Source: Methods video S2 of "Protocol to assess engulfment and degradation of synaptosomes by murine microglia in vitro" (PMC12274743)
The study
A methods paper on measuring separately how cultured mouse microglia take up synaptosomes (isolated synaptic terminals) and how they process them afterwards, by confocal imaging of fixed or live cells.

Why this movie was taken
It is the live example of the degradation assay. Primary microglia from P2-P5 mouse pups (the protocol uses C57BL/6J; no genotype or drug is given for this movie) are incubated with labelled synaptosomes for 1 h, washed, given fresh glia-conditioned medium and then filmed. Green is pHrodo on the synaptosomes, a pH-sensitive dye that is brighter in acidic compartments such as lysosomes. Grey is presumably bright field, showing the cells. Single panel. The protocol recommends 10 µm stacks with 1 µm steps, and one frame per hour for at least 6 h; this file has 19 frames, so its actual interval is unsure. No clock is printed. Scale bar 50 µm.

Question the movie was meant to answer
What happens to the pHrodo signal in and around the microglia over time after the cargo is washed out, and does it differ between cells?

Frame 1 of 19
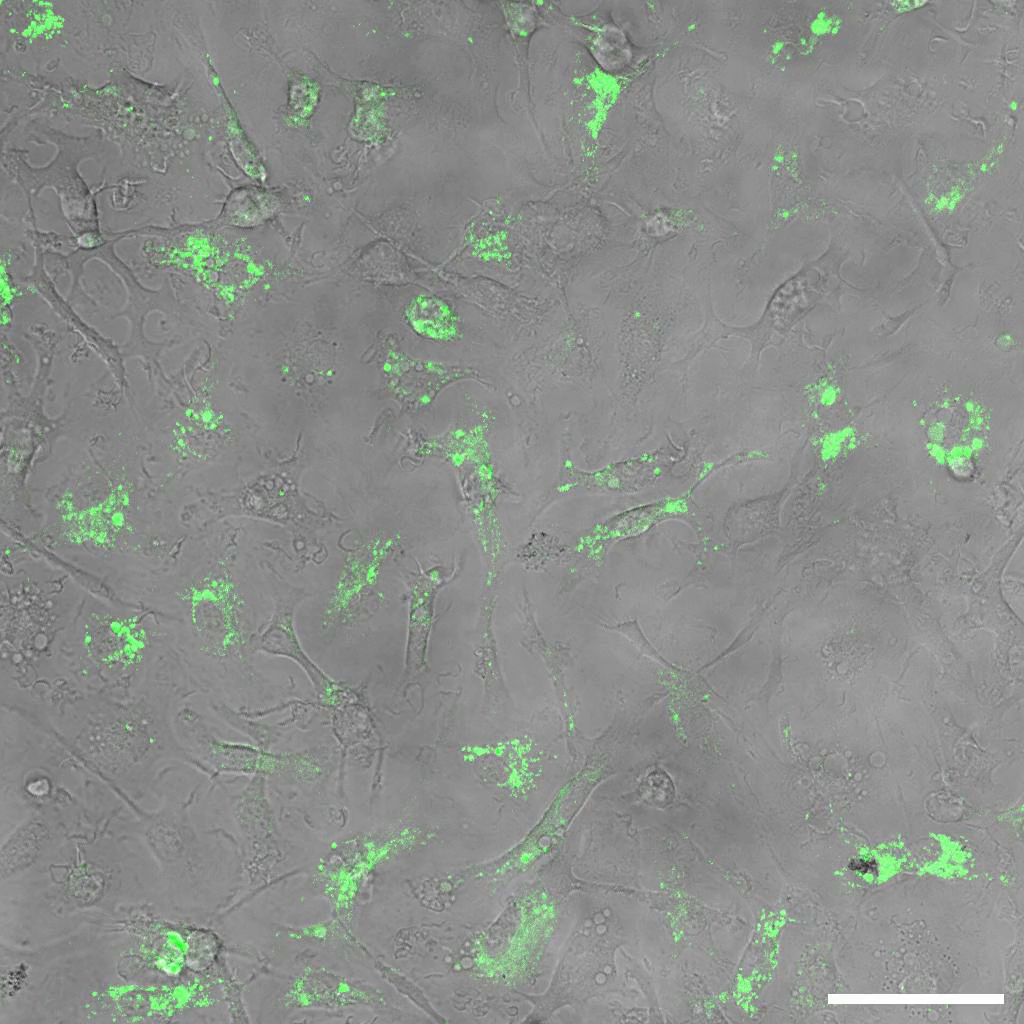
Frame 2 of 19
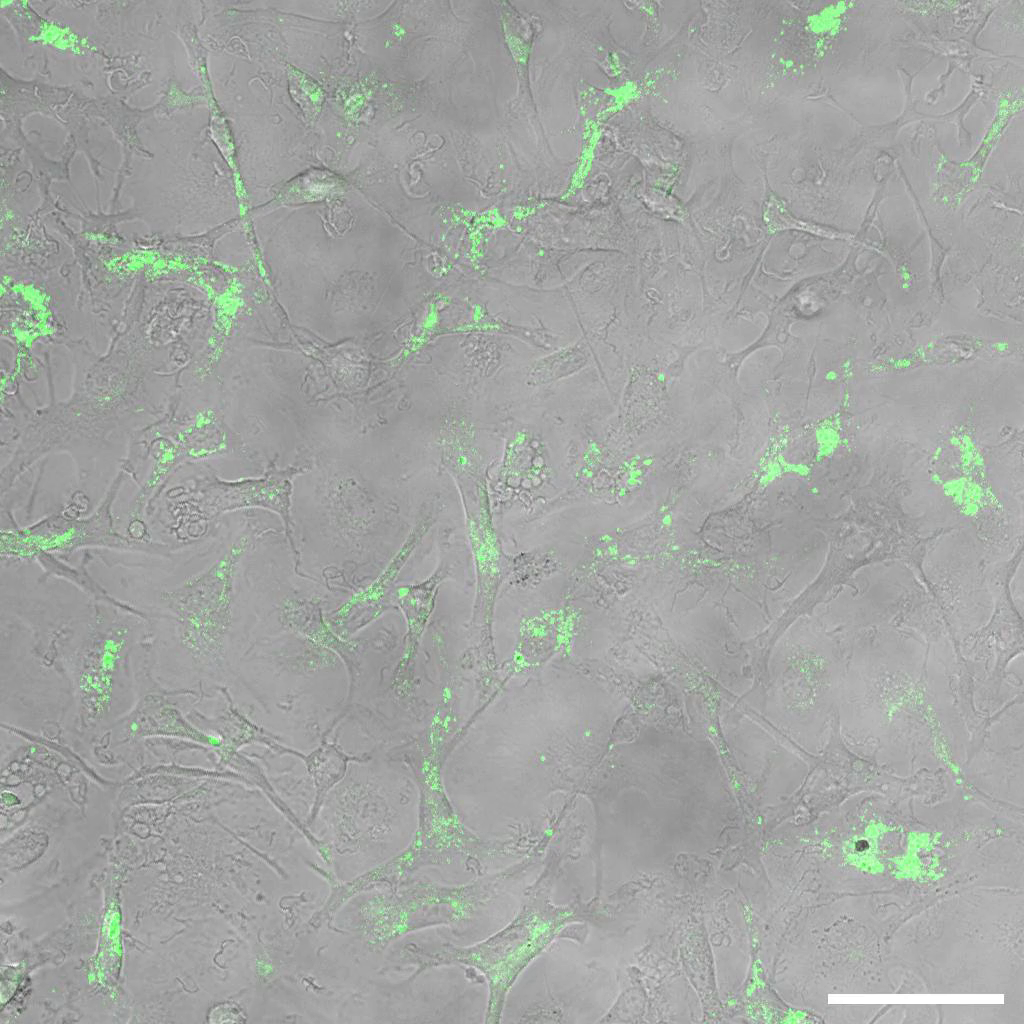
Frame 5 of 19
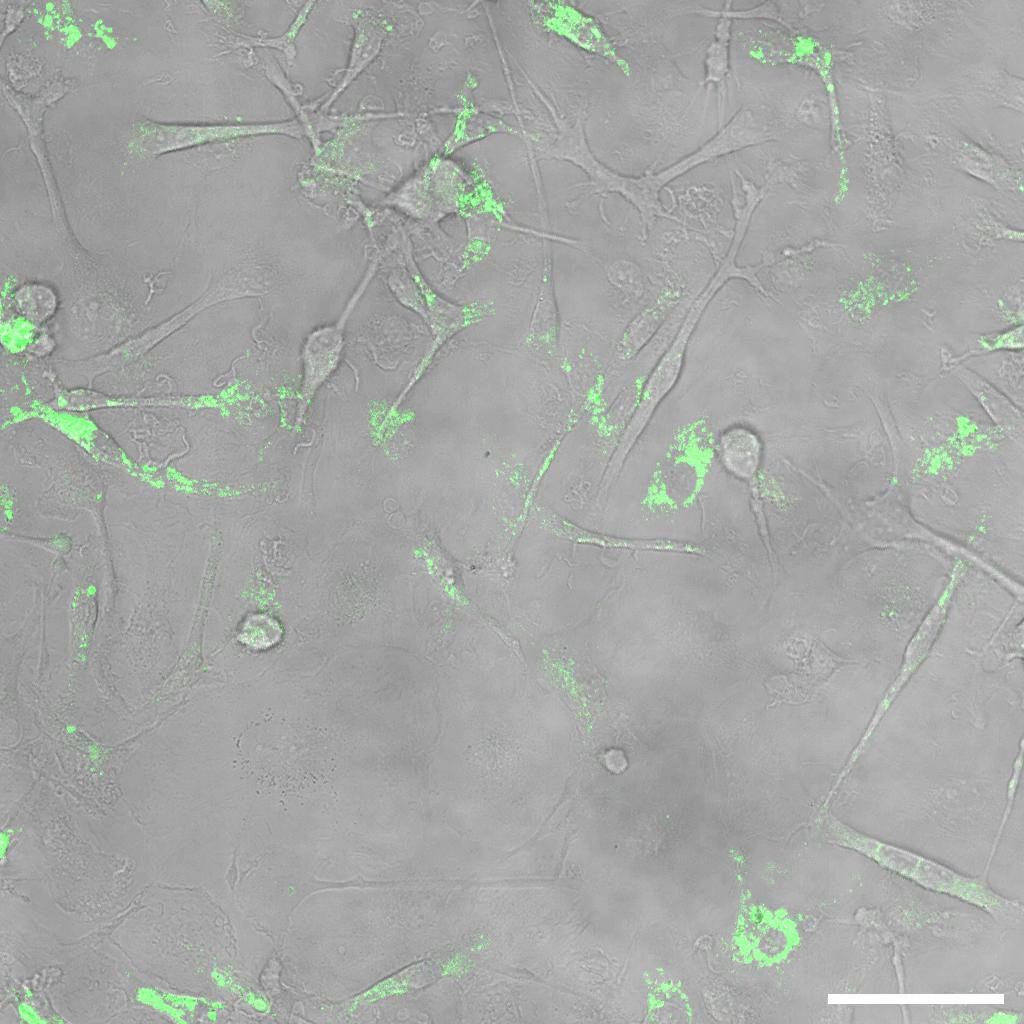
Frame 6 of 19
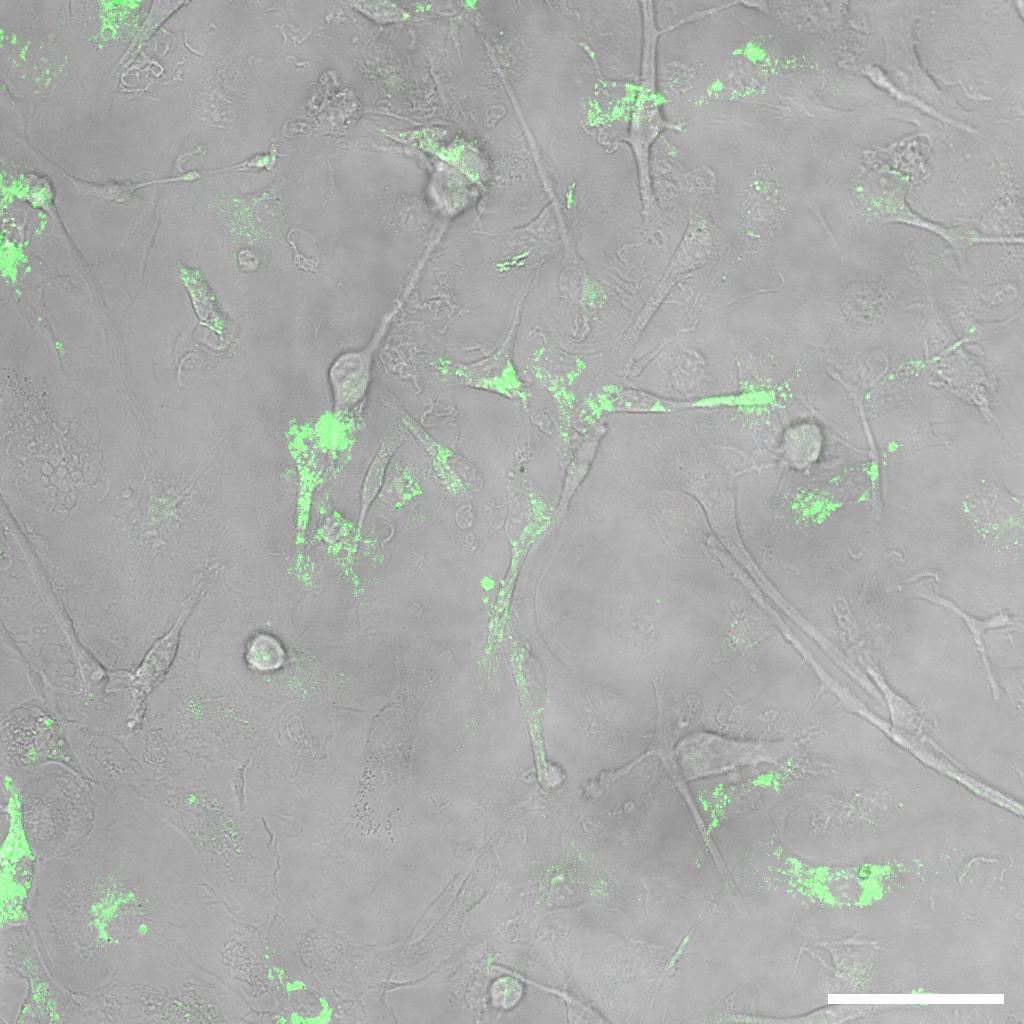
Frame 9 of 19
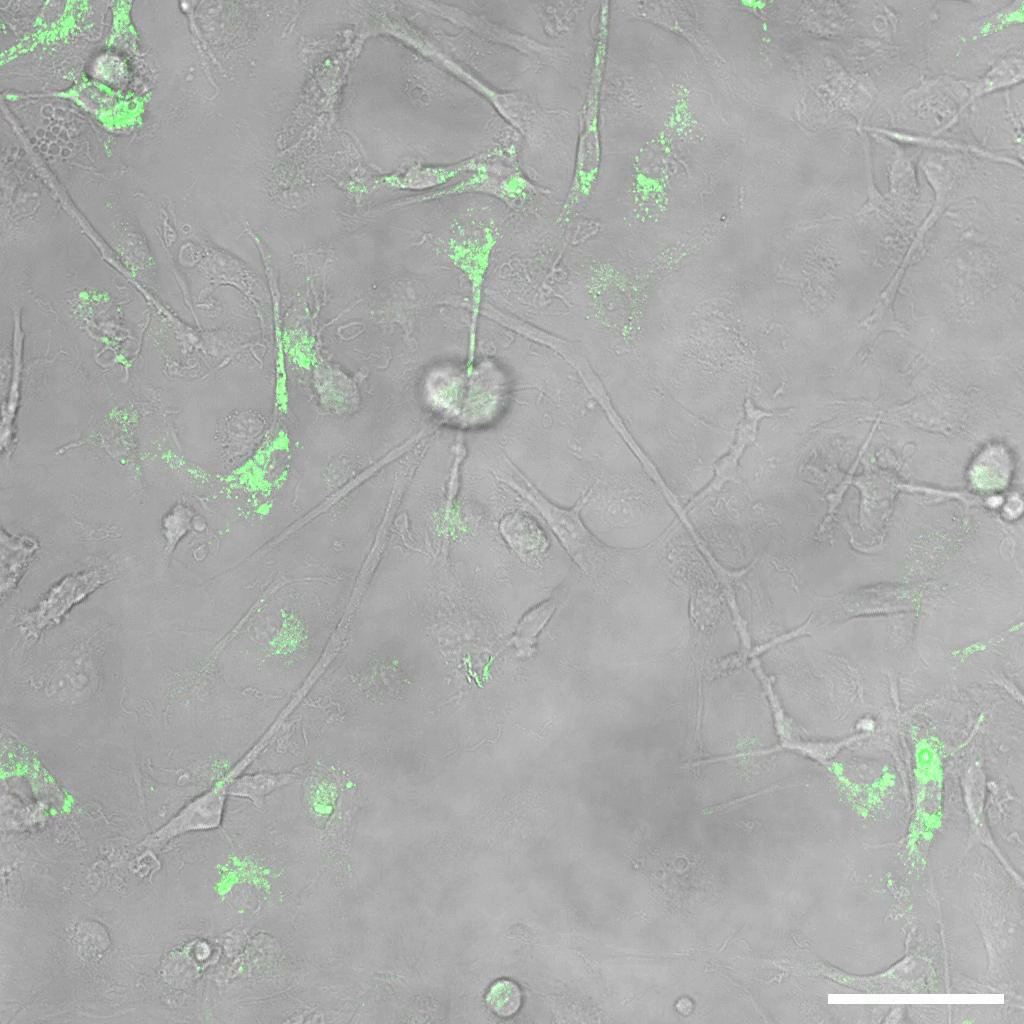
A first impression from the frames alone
Thin process carrying pHrodo puncta seems to link two heavily loaded microglia. Seen: a narrow beaded line of pHrodo signal leaves the loaded cell at the left edge and reaches the next loaded cell, about 40-50 µm away by the scale bar. It is much thinner than either cell body. My notes treated strung-out compartments as transport within one cell. Known from other work: microglia can share protein aggregates through tunnelling nanotubes. Inference: acidified phagolysosomes may pass between microglia, so a cell could lose signal without digesting anything and a packed cell could be a recipient. A long process that only touches or overlaps the neighbour is an equally simple reading, and the bridge is seen in one frame.

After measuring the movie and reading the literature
Loaded microglial arm meets a loaded neighbour
In one frame a thin, bead-bearing cell arm runs between two microglia full of swallowed synaptic material, but whether the cells are joined is not resolved and no cargo is shown passing from one to the other.

The tests that would decide this (a membrane or actin label, marked donor and acceptor cells, frames minutes apart) cannot be run on this movie. What remains is one thread, between one pair of cells, in 1 of 19 frames.

Microglia that have swallowed pHrodo-labelled synaptosomes hold the acidified cargo in their bodies and also in their arms. In frame 4 a thin process leaves the brightly loaded cell at the left edge and runs about 48 µm towards a second loaded cell. It carries green beads well above background and lies on a bright-field line, so the structure is real. Signal is weak for 6.4 µm before bright beads resume beside the right-hand cell. I first took that gap as a sign that the arm stops short. A comparison does not support this: 7 of 8 traces along other arms, each judged by eye to be mainly one cell, have a weak stretch at least as long. The bright-field line fades there but does not clearly break. Contact is plausible; joining is unresolved.

Frames are too far apart to follow cells. Green patterns hardly match between successive frames (0.00-0.25, against 0.57-0.64 in the uptake movie), and the thread cannot be found again in frames 3 or 5.

In the uptake movie, one loaded cell keeps a bead-bearing arm in about 4 of 5 frames while the arm reaches a rounded neighbour. Single beads cannot be tracked there, so this shows an ordinary arm in contact and does not test transfer. A rough survey of both movies gave 101 detections of thin green arms at one body and 10 at two; by eye only 2 of those 10 look like an arm between two cells.

My best reading, about 75% and inferred, is an ordinary process of one cell with its own phagosomes, touching or overlying the neighbour. Two meeting processes come next at about 15%, and a cargo-passing bridge at about 7%. The last has precedent. Microglia pass alpha-synuclein through actin connections (PMC8527836, opened), but that was shown with marked donors and acceptors, and exchange was much lower for amyloid-beta and tau. Only the cargo would be new.

The source paper's figures and supplement show cargo in arms, and the text I read does not discuss passing it on. Export as a confound in a degradation assay is a fair design point, but this frame adds no evidence for it.

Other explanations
1. Two processes, one from each cell, meeting or crossing in projection: about 15%. For: beads on the right lie close to the right cell's cluster, and bright field is weakest between the two sets. The protocol advises 10 µm stacks and maximum projection for analysis; whether this movie is projected is not stated. Against: one smooth line, and gaps are usual within single arms. 
2. An open or docked bridge carrying acidified compartments (nanotube-like): about 7%. For: shown between microglia for alpha-synuclein, with both thick and thin connections; the bead gap does not exclude it. Against: no positive evidence (1 frame, no bead movement, no acceptor known to be unloaded). 
3. A retraction fibre, or one stretched or dividing cell: about 3%. Against: the right mass surrounds what looks like its own nucleus-sized clear area and the left cell has its own compact body. 
4. Compression or display artefact as the whole cause: below 1%. The signal is well above background and lies on a bright-field structure.

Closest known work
Nearest opened: PMC8527836. Primary microglia pass alpha-synuclein to neighbours through F-actin connections, short and thick (40-60 min) or long and thin (about 3 min). On average 8% of acceptors were positive after 5 h, and exchange was much lower for amyloid-beta and tau. Same: cultured microglia with cargo inside thin connections. Different: donor and acceptor labels, separated cultures and actin inhibition, and protein aggregates instead of synaptosomes. What would be left as new is only the cargo type, and it is not shown here. 
Opened: PMC12274743, the source protocol; pHrodo in arms, no transfer claim. 
Not opened, abstracts only: PMC8291706 (alpha-synuclein in lysosomes through nanotubes of neuronal cells), PMC5719970 (astrocytes), PMC6787037 (macrophage lysosome delivery), PMC12002979 (neuron-microglia nanotube protocol). 
Five searches returned no paper on engulfed synaptosomes passing between microglia; they covered titles and abstracts in the open collection only.

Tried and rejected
- Bead gap as evidence that the thread stops short: rejected after comparison with 8 traces of other arms. 
- Following the thread or the pair into frames 3 and 5: failed. Green correlation between successive frames is 0.00-0.25 in this movie, against 0.57-0.64 in movie S1. 
- Bead movement or direction: not measurable in either movie. 
- Loss of green over the field (5.4% to 1.0% of pixels) as evidence for or against transfer: rejected, since transfer within the field need not alter the total, and bleaching or emigration could. 
- Automatic bridge count: kept only as a rough guide, because most two-body hits were single cells by eye.

